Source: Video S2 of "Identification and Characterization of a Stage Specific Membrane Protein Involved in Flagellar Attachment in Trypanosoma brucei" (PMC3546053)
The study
The authors characterise FLA3 in African trypanosomes, flagellated single-celled parasites. They use a tetracycline-inducible RNAi construct to deplete the FLA3 mRNA and examine growth, cell shape, the flagellum and movement.

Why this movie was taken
It is the uninduced control for a companion movie of the same cell line grown with tetracycline. Here bloodstream form FLA3 RNAi cells were grown without tetracycline, so the double-stranded RNA was not induced. Live cells are filmed by phase contrast in a single panel; there is no fluorescent marker, and cells appear dark on a grey background. Each cell normally has one flagellum, which emerges at the posterior end of the cell. The printed clock runs from 0 to 8.947 s over 128 frames, about 0.07 s apart. Scale bar 10 µm. The ruler ticks around the field and the coloured time bar at lower right are software overlays.

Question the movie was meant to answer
How do the cells move without induction of the RNAi, and how is the flagellum arranged relative to the cell body?

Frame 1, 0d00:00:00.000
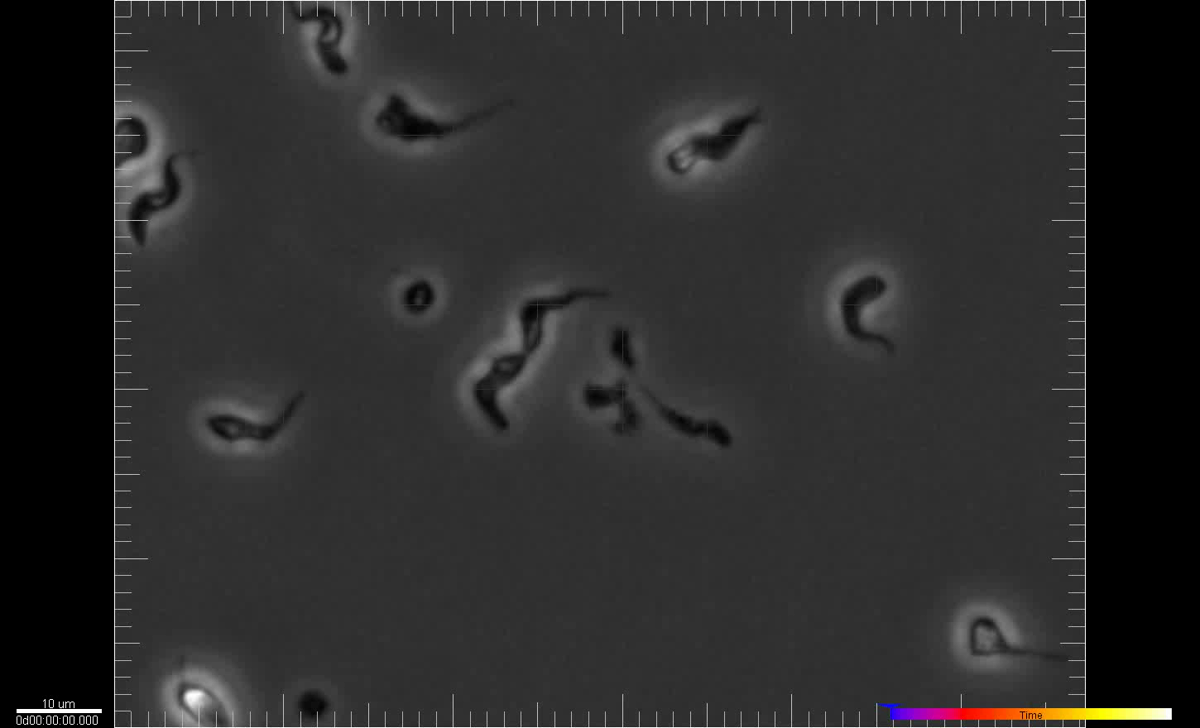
These are bloodstream-form African trypanosomes, each built around a microtubule corset that keeps the body long but flexible. The flagellum emerges from a pocket near the posterior end and normally runs forward along the body, held by the flagellum attachment zone, with a short free tip at the anterior. In other work, its beat usually starts at the tip and travels toward the base. Because the flagellum is tethered, each wave bends and twists the body and pulls the cell tip-first. Related FLA proteins span the gap between flagellar and cell-body membranes (PMC12831198), so FLA3 is a reasonable candidate for this tether. Without tetracycline, FLA3 should remain, and this movie gives the baseline.

At time zero most cells are slender and caught in different bends, such as an open C, as expected if flagellar force reaches the whole body. The longest, serpentine object, about 20 µm end to end, is pinched near its middle, so it may be two joined cells. Several cells taper to a thin process, probably the anterior free flagellum, and I see no clearly detached flagellum. Pale windows within some cells probably mark folds or the undulating flagellum-membrane edge. Several bodies lie close together centrally, perhaps a contact or one contorted cell. Compact round profiles could be rounded or end-on cells. Beating and direction need later frames.

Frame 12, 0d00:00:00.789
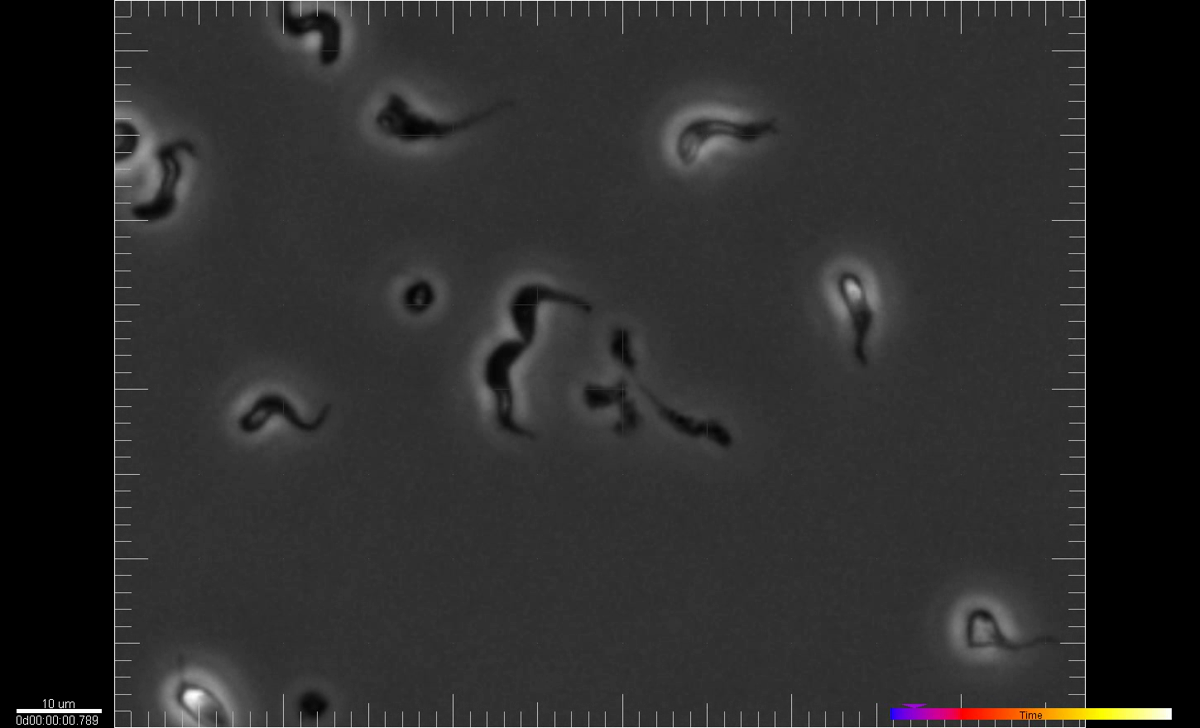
The uninduced cells are actively beating, and their bodies bend with the flagellum, as expected if the attachment zone couples the two. The serpentine object nearly straightens and refolds within 0.8 s, and the C-shaped cell closes into a narrow fold. Shapes differ even between neighbouring frames, so the wave direction can't be read; about 14 frames per second is slower than the roughly 18 Hz beat known from other work (PMC3499580).

Vigorous beating gives little travel. The left-hand slender cell advances about 3 µm toward its thin end, consistent with tip-first swimming, while the upper-left and upper-right cells gain only 1–2 µm and the right-hand cell none. Frequent reversals or surface contact could explain this. The looped cell whips its long process while its body barely shifts. The upper-right cell has a broad body and its thin end forks into two short prongs, so it probably carries two flagella and is preparing to divide.

I see no flagellum peeling off a moving body, though phase contrast resolves attachment poorly. The central cluster, one tapered cell and the small round profile stay fixed, so they are probably dead or stuck. The serpentine object's waist and two tapered ends suggest a late-dividing pair, still unproven.

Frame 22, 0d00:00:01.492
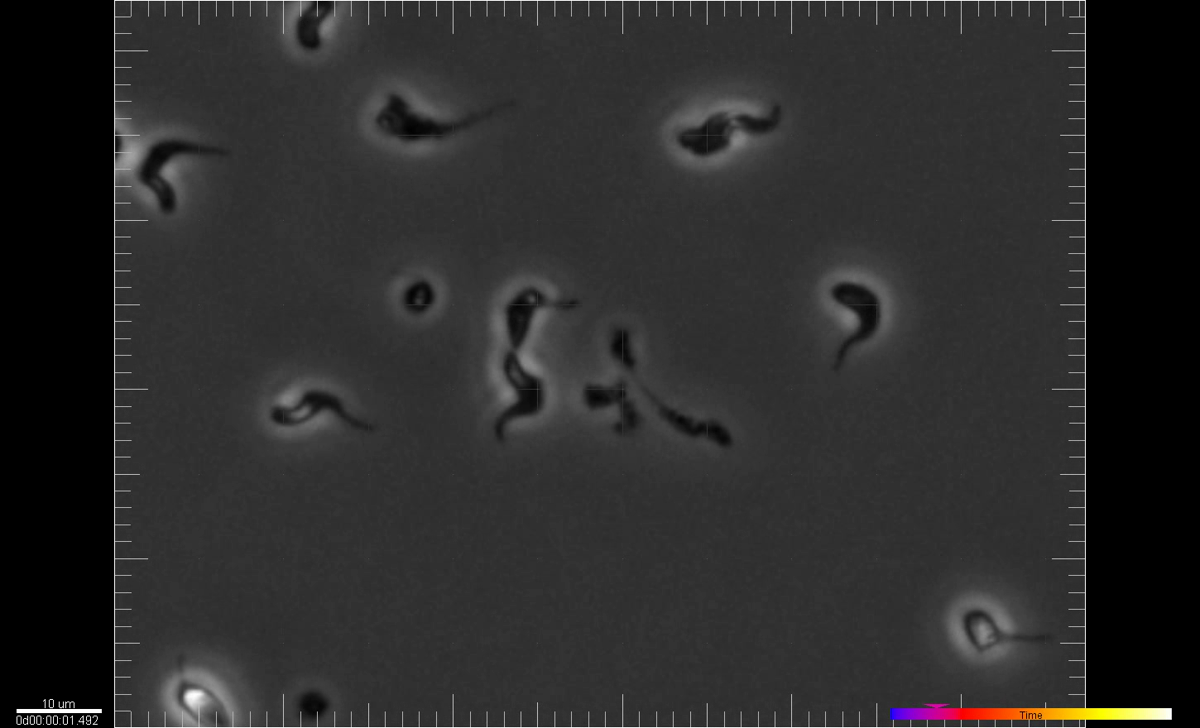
The slender cell at left is now clearly swimming tip-first. It beats through several bends while advancing another 4–5 µm in 0.7 s, in the same direction as before. That is about 6 µm/s, and it shows that this cell's flagellar bending is converted into net travel. Its neighbours at right and upper right only fold, hook and twist. The pale windows in them come and go within a few frames, which fits bodies rolling as they bend rather than fixed gaps under a detached flagellum.

The serpentine object looks more like a pair in late cytokinesis. Its halves bend independently about a narrow waist, straighten, then refold, with thin ends pointing outward. In other work, trypanosome daughters stay joined by their posterior ends until abscission, so their flagella would pull in opposite directions. This probably explains the vigorous motion with little displacement. The waist is not seen to break.

The looped cell moves mainly its thin process, and the presumed dead cells stay still.

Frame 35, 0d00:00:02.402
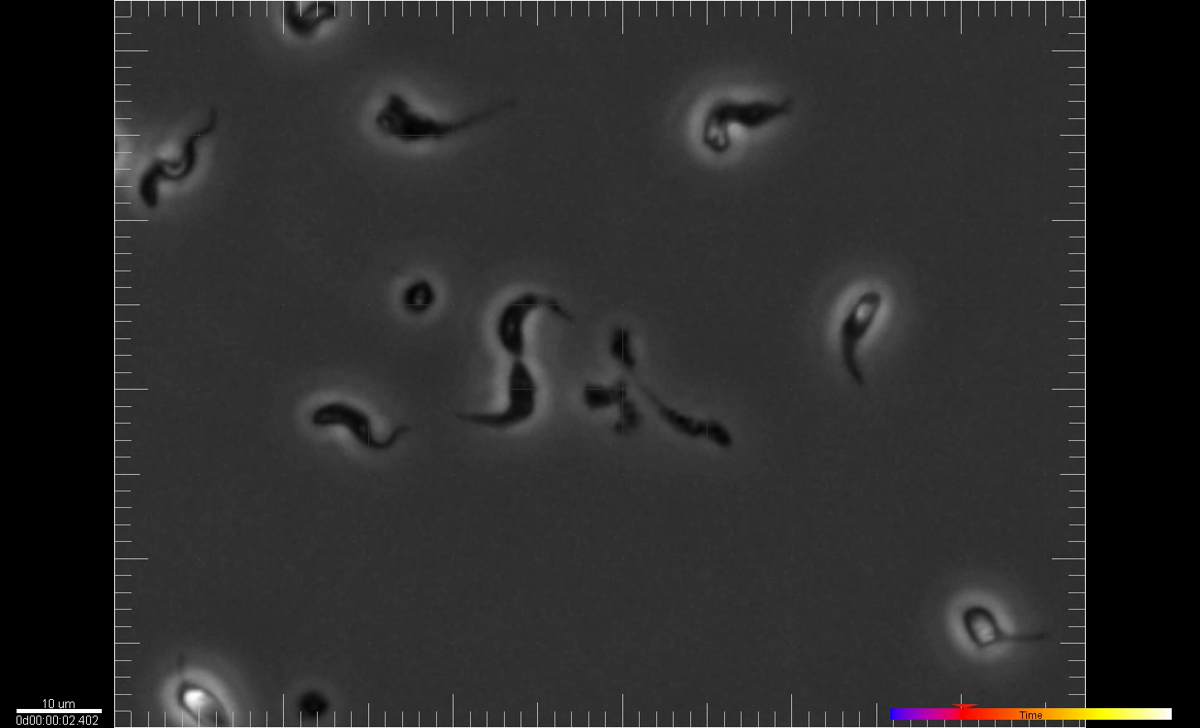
The uninduced cells keep converting flagellar beating into whole-body bending, but only some of that becomes travel. The slender cell at left advances about another 5 µm tip-first in 0.9 s, roughly 5.5 µm/s, folding and re-extending on the way. Its heading bends only gently, so it is making a persistent forward run. The upper-left cell unrolls from a hook into several tight bends while its body advances only about 1 µm, so strong beating alone does not guarantee fast progress. The right-hand and upper-right cells gain only about 1–1.5 µm.

The joined pair again fits late cytokinesis: the two bodies narrow almost to a point where they meet, while their thin ends swing separately. The bridge hardly moves and does not break, consistent with opposed pulling.

In the right and upper-right cells, pale centres with dark rims last several frames. They could be tight folds, but bodies tilting out of focus are as likely, and this may also apply to the "looped" cell. No flagellum visibly separates along a moving body, although fine detachment would be hard to resolve.

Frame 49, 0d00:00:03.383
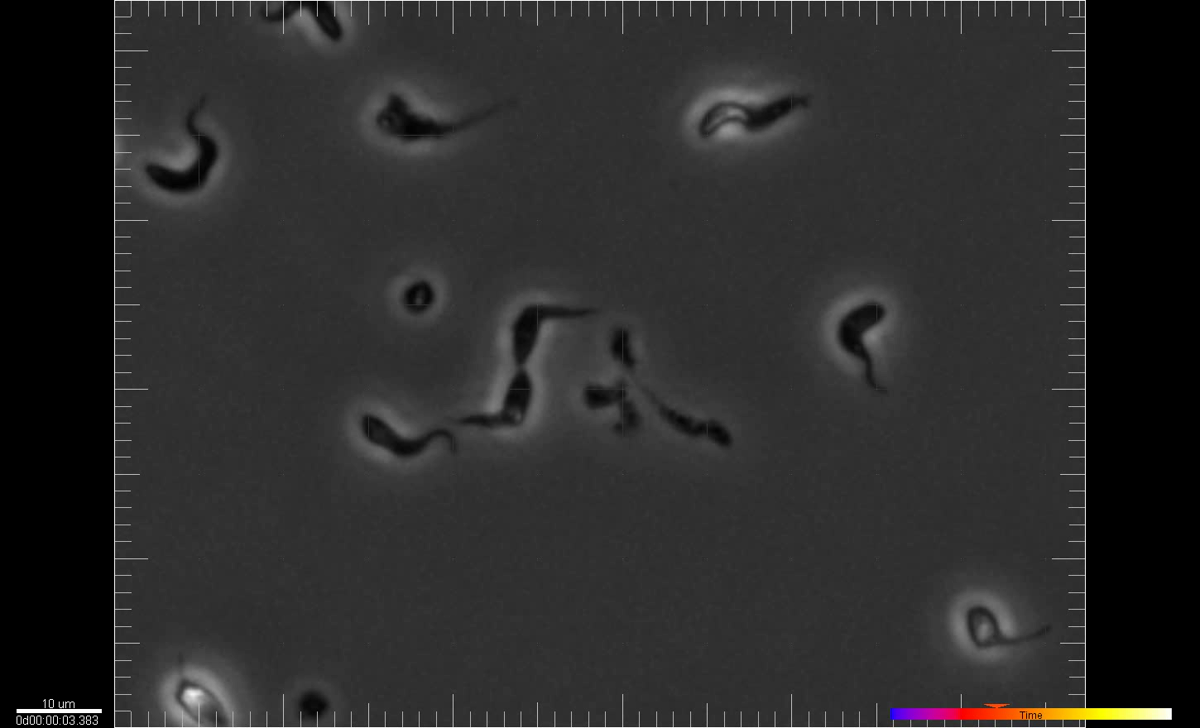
The slender swimmer keeps up its tip-first run, covering nearly 6 µm in 1 s, so the flagellum is still delivering useful thrust at about the earlier speed. Its body alternates between a hook, an S and a straighter form while its heading holds, and it turns pale-centred and dark again twice. That reversibility favours rolling or tilting through focus over a gap under a loose flagellum. Its tip now nearly reaches the joined pair's lower thin end, but no contact response is visible.

The pair flexes mainly where each thick body tapers, swinging its thin ends into sharp kinks around an almost fixed waist. The bridge persists, so the opposed-pulling explanation still fits.

The upper-left cell passes through an angular bend and straightens before curling into a C, gaining only a few micrometres at most. The right-hand cell unfolds from a pale loop into a dark hook, so its loop was transient. The lower-right looped body keeps its shape and place, suggesting it is stuck or impaired.

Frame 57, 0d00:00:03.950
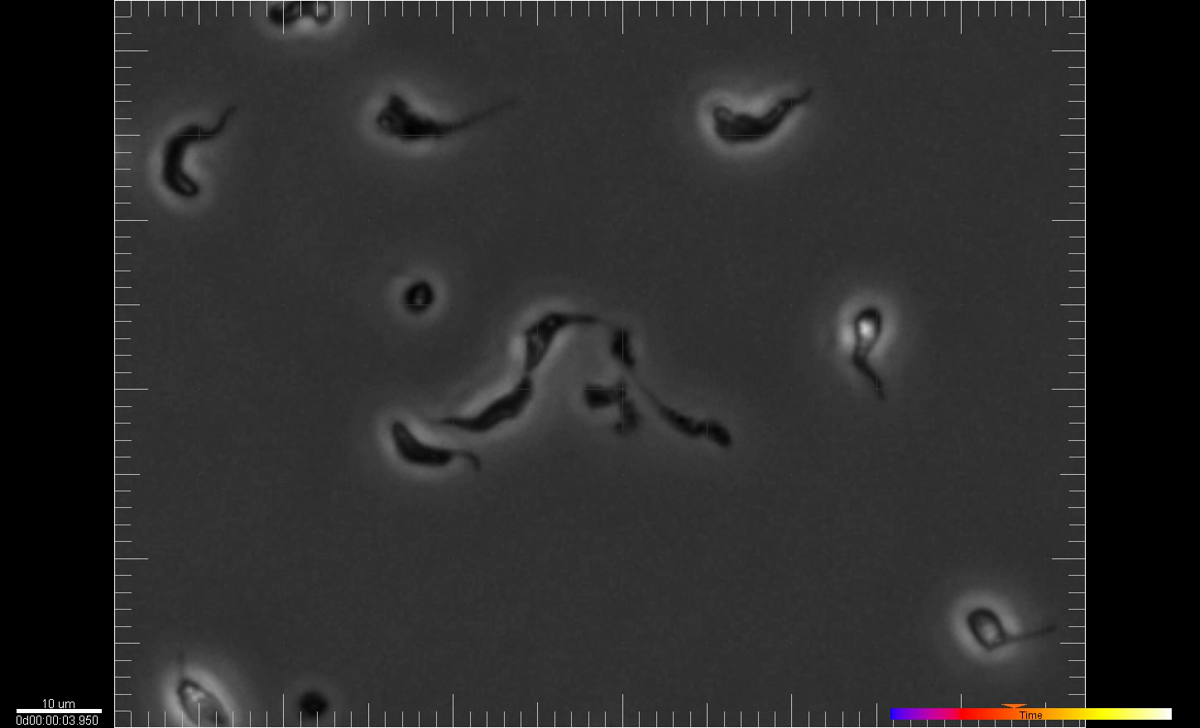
The slender swimmer keeps its tip-first run, advancing 3–4 µm in under 0.6 s (about 6 µm/s). Its front end arches, whips sharply aside and recovers, yet it slips past the joined pair's lower thin end with its heading largely unchanged. Nothing shows it stopping or reversing on contact, though close passage and true touching look alike here.

Both halves of the pair turn pale-centred in the same few frames, then darken. Probably rolling or lifting at one end is passed through the bridge to the other, which would fit a mechanically continuous late-dividing pair. The waist shifts just over 1 µm but does not part.

The upper-left cell reverses its curvature through an S, swinging both ends 4–6 µm while the middle of its body advances only about 0.5 µm. Yet it now lies about 6 µm tipward of its starting place, so it is travelling slowly rather than writhing in place. The right-hand hook recloses into a pale loop while shifting about 1 µm toward its thin end, so this is a repeating bend or tilt during slow travel. No flagellum visibly separates from a moving body.

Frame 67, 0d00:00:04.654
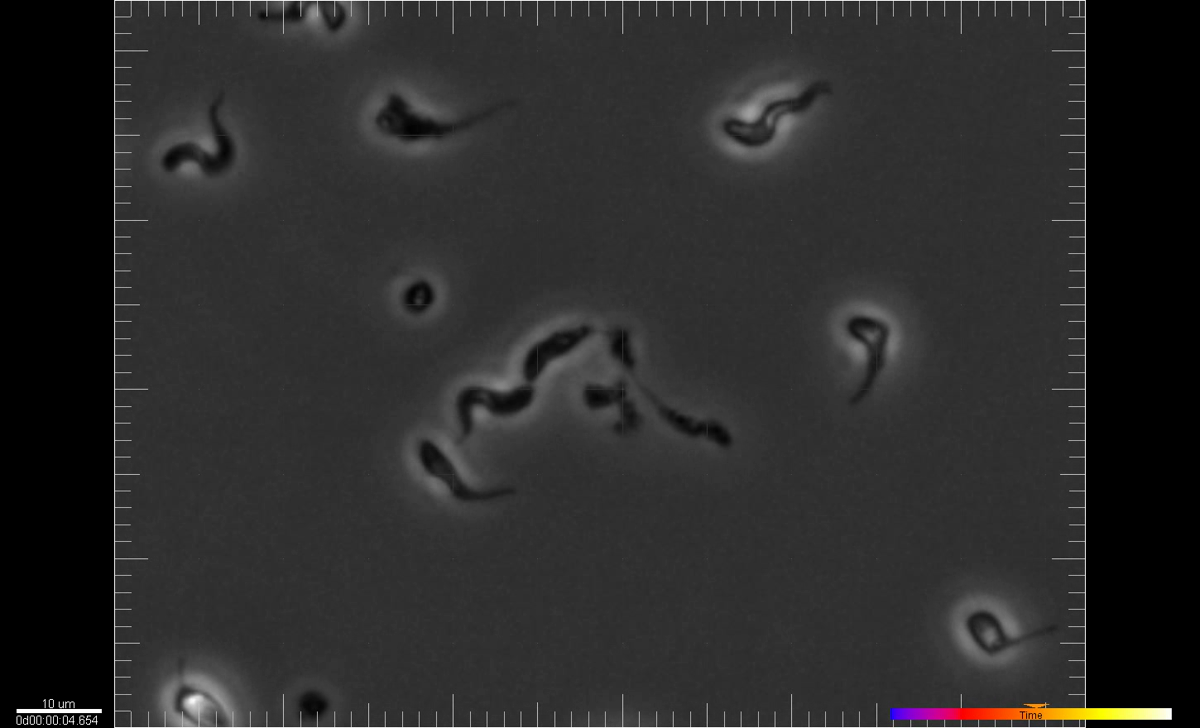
The slender swimmer is still converting its beat into forward travel: both its blunt and thin ends move 4–5 µm tip-first in 0.7 s, again about 6 µm/s, carrying it clear of the joined pair. During the run its thin front kinks almost at right angles while the thick rear stays fairly straight, then the whole body takes an S and re-extends. The narrow anterior is probably the more pliable part, because the corset there contains fewer microtubules, so an attached flagellum deforms it most. A brief pale-centred phase reverses within a few frames, again suggesting rolling or tilting.

In the joined pair, the lower cell folds into a tight S while the upper one straightens, with the waist nearly fixed and unbroken. This supports independent beating on either side of a persistent bridge.

The upper-left cell straightens, then bends into another S. Its blunt end swings about 4 µm, but its body advances about 2 µm, bringing it nearly 8 µm tipward since the start, so slow sustained travel is now well supported. The upper-right cell unfolds while gaining about 1.5 µm tip-first, and the right-hand cell gains about 1 µm.

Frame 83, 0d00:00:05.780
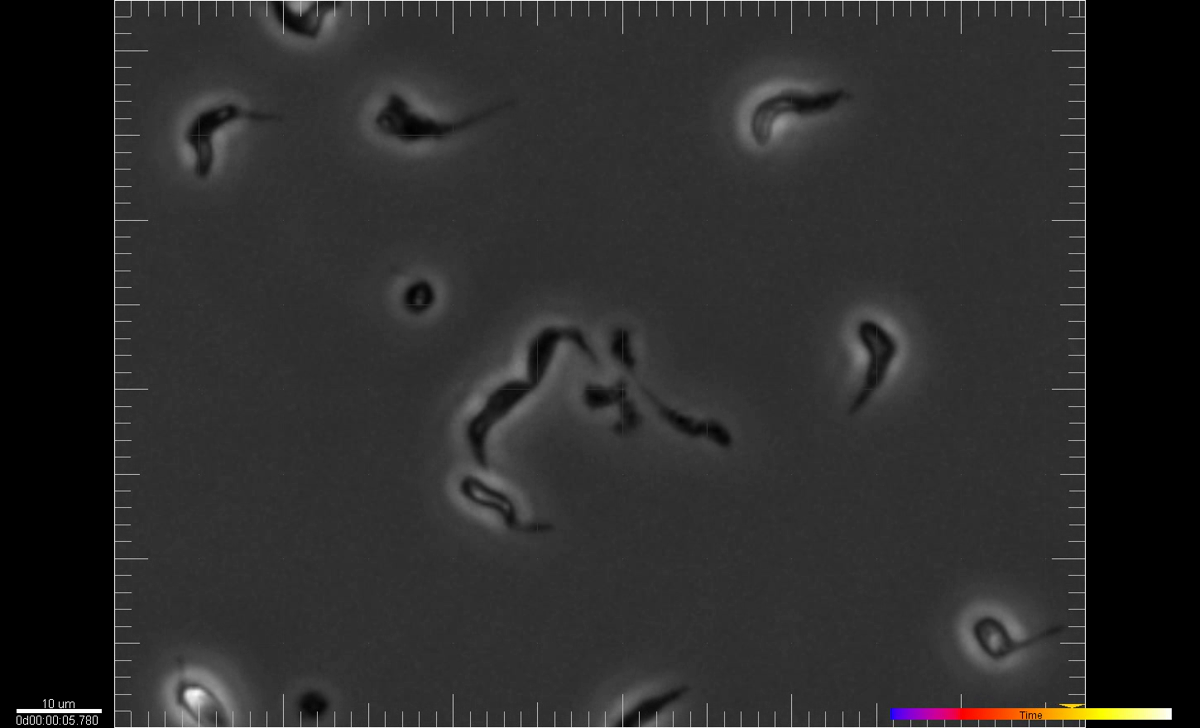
The swimmer below the joined pair sustains its run, with blunt and thin ends both moving 6–7 µm tip-first in 1.1 s (about 6 µm/s). Its body alternates between dark and pale-centred roughly two to three times per second; this probably reflects rolling about its long axis, as known for trypanosome swimming, though tilting through focus remains possible.

The joined daughters have swapped postures: the lower one unfolds nearly straight while the upper one curls, then arches its thin end downward. The unbroken waist barely moves, again favouring independent flagellar forces across a bridge.

The upper-left cell reverses its main bend, swinging its thin anterior from upward to rightward. Its ends shift 4–8 µm, while the thick body gains about 2 µm, continuing its slow tip-first travel through a repeating set of postures. The upper-right cell gains about 2.5 µm tip-first. Another cell enters from the lower edge from about 4.9 s, thin end first, so tip-leading travel isn't unique to one cell.

The lower-right looped body shifts about 1 µm while the presumed dead cells stay fixed, so "stuck" was too strong. I still see no detached flagellum on a moving body.

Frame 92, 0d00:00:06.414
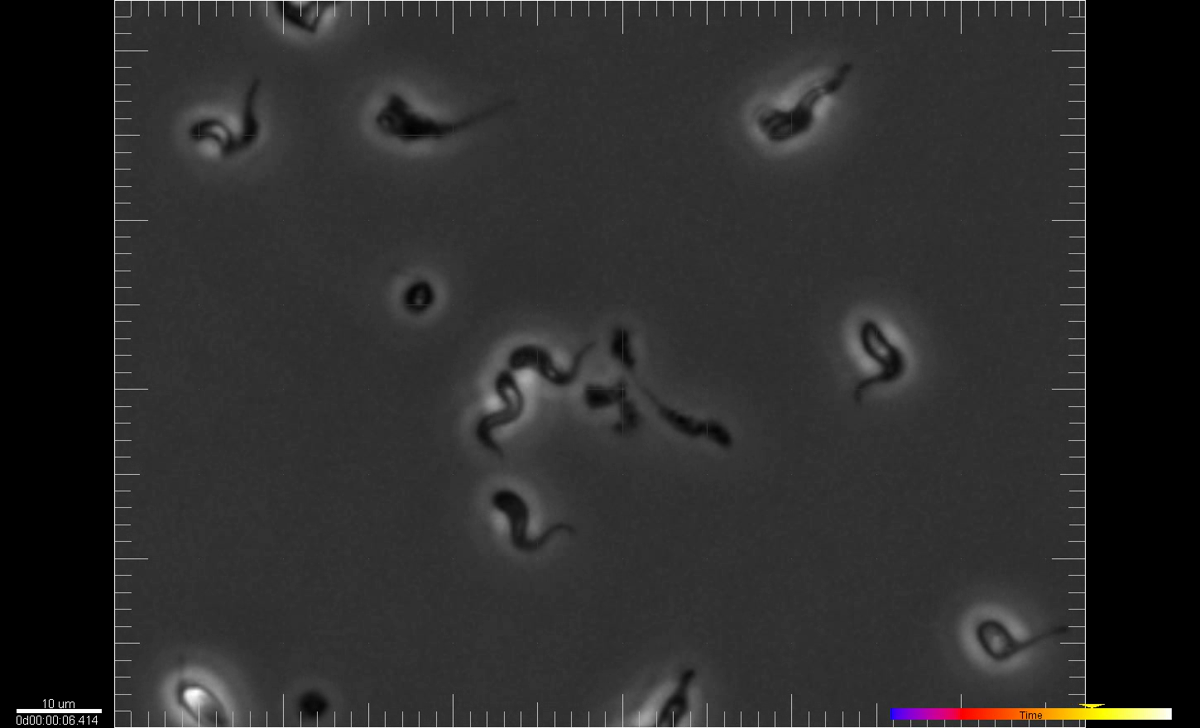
The joined daughters both fold at once this time: each body goes from a broad bend to a tight S, and the angle between them sharpens, drawing the waist 3–4 µm to one side. With both halves shortened and their thin ends still pointing apart, the bridge is probably being tugged by two flagella rather than anchored. That softens my earlier view of an almost fixed waist. The bridge now looks very thin, but the halves don't move apart, so I can't call it abscission. Both turn pale-centred together again, supporting mechanical coupling. The upper daughter's thin tip sweeps up to the immobile cluster and swings clear, without evident sticking.

The swimmer advances another 3–4 µm tip-first in 0.6 s, keeping its earlier speed, and alternates between pale and dark about every 0.4 s, consistent with the suggested rolling.

The upper-left cell hooks into an S, pulling its blunt end inward and swinging its tip up while its body gains about 2 µm. The upper-right cell refolds with about 1 µm of advance, and the right-hand cell refolds in place. No flagellum visibly lifts away from a moving body.

